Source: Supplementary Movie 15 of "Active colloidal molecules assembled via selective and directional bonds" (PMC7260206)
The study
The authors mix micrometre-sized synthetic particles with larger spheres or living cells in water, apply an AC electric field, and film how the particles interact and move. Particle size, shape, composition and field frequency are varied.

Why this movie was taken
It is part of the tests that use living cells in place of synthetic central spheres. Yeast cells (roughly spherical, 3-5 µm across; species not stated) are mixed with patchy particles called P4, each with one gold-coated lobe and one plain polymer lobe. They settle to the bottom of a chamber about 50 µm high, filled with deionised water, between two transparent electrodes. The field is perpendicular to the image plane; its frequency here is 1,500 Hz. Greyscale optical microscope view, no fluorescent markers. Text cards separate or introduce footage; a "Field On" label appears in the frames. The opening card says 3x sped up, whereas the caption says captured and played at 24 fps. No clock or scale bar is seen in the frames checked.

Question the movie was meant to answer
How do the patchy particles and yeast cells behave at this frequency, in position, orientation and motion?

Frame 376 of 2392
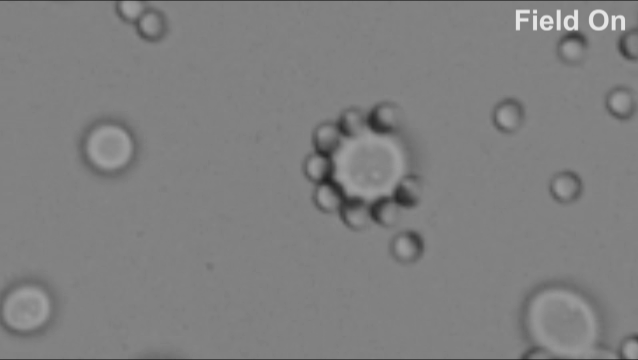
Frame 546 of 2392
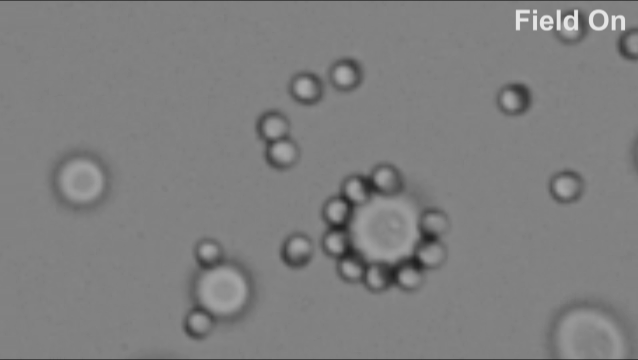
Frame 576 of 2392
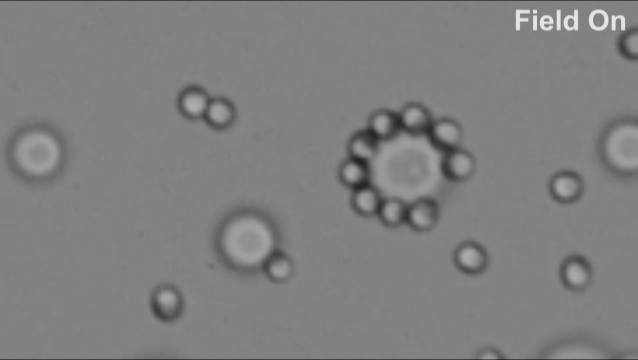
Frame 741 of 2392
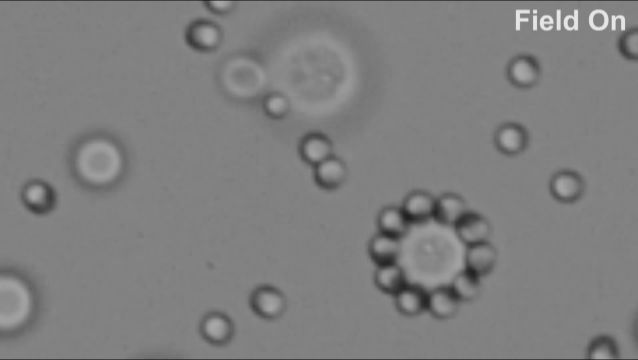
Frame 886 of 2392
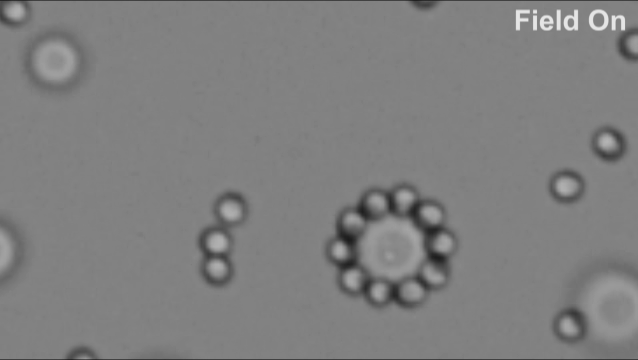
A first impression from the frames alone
Neighbouring particles sit farther apart in the carousel than in the static chain, even before either ring closes. Read by eye from the contact sheets, neighbour centres are about 24-27 display pixels apart in the carousel's open arc (137, 376, 576) and about 23-25 after closure (911, 946). In the static assembly they are about 18-22 apart (1571, 1639, 1776, 2186, 2322). Touching free pairs measure about 21-24 in both clips, so a large change of scale is unlikely. Ring radii are similar, about 40 display pixels, yet one holds ten particles and the other twelve. Inference: carousel members keep a small gap or lie in a different orientation and can slide, while static members are pressed together, tipped up or staggered in height and jam. Spacing would then mark the outcome hundreds of frames before closure, and would link particle number, wall sliding and speed, which the notes treat separately.

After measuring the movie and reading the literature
Wider carousel spacing is mostly a zoom difference
In the one rotating ring and one static ring filmed, particles look farther apart in the rotating one mainly because that clip was enlarged about one-sixth more; once this is corrected, the filled rings have nearly equal spacing, although the earliest part-filled arc of the rotating ring still looks somewhat looser.

Two tests this finding needs cannot be run: there is one yeast per outcome, so spacing cannot be shown to predict motion, and there is no z-stack, so tilt and height are unknown.

Yeast cells in this movie collect patchy particles along their rim. One finished ring turns; the other stays still. The first reader saw wider spacing in the turning ring and proposed that this gap lets particles slide and foretells the outcome. In displayed pixels the difference is there: 31.8 versus 26.2 px. Most of it is not a property of the particles.

The clips were enlarged by different amounts. Enlargement leaves a null in the power spectrum at the original pixel frequency, found at 0.286 cycles per pixel in the carousel clip and 0.333 in the static clip: 3.5x and 3.0x, ratio 1.167. Isolated particles support this, with dark-ring radii of 13.7 and 11.9 px, ratio 1.15. Their thresholded diameter, which depends on focus, gives 1.107. Free pairs misled the first reader because those in the static clip sit farther apart.

After correction the closed rings measure 8.73 source pixels (ten particles, 18 frames) and 8.94 (twelve particles, 19 frames). They agree within 3% for any scale ratio from 1.107 to 1.167. At nine particles the values are 9.05 and 9.07. The static ring is about 20% larger in source pixels, and equal spacing round it gives twelve rather than ten, with no gap or squeezing needed.

One remainder goes against a pure scale account. Early carousel arcs, frames 197-297, lie mostly at 9.3-10.3 source pixels, against 9.0-9.7 in 16 early static frames. The excess is about 9% at five particles, 3% at seven and none at nine; with the lowest scale ratio it would be 14%, 9% and 5%. Early carousel particles look tilted, with half-dark lobes, and the measurement follows the bright lobe, so tilt may pass for distance; this is inferred. A less reliable detector gave a larger open-arc excess.

The source paper describes touching particles at 800 Hz and explains turning versus stuck rings at 1,500 Hz by chance alignment and irregular cell shape. Fig. 6 and Supplementary Figs 16-17 plot no spacing, nor did supplementary passages read. No abstract returned by three searches links ring spacing to rotation. None of the four other movies opened contains a rotating ring.

Verdict: a real display difference, mostly misread. In this single pair, spacing does not separate turning from static once the rim is full; whether early looseness matters is untested.

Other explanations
1. An early gap marks the later outcome (about 7%). For: 24 of 25 carousel frames in 197-297 are at or above 9.33 source px, vs 9.02-9.67 in 16 static frames. Against: about 3% at N=7 and none at N=9 with the null-based scale; one assembly per outcome, so prediction is untested.

2. The early residual is tilt or lobe position (about 55% as its cause). For: early carousel particles show half-dark lobes, and the detector follows the bright lobe. Against: tilt not measured.

3. The early residual is loose binding at low occupancy, unrelated to outcome (about 25%). For: carousel spacing falls as N rises. Against: the static arc falls only slightly (9.30 to about 8.95).

4. Static members are pressed together or staggered in height (about 10%). For: gaps near 7.6 source px recur beside gaps near 9.5-10 in the static arc. Against: mean spacing in the filled rings is not smaller. No z data.

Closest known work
PMC7260206 (source paper, opened) is the nearest: same experiment, same two outcomes, tight packing described for 800 Hz and outcome attributed to chance alignment and cell shape. What is left as new is only the correction that the two clips differ in enlargement and that filled-ring spacing is equal. PMC11775524 (opened, keyword passages): metal-patched active particles revolve on passive particles in an AC field; small mixed clusters, no ring spacing round a cell in those passages. PMC11440515 and PMC10191443 (search abstracts only, not opened): colloidal molecules with mutually repelling passive ligands, and Quincke roller clusters; different systems. Three searches showed no paper linking ring spacing to rotation or jamming of patchy particles on a yeast.

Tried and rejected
Dust-spot registration to obtain scale: best matches 6 spots with inconsistent scales. Free-pair spacing as a ruler: static-clip pairs are not in contact. Template matching of ring members: missed dark-tilted particles, replaced by peaks along the ring, which still gives stray peaks in some frames, for example 273, 577 and 2185. Movie 14 scale: null also at 0.286 but in a wider decode; its eye-read ring would be about 10.8 source px in a static assembly, not trusted as a comparison. Alternative scale ratios 1.107 and 1.137 were carried through: closed rings still agree within 3%, but part-filled arcs then stay 2-14% wider.

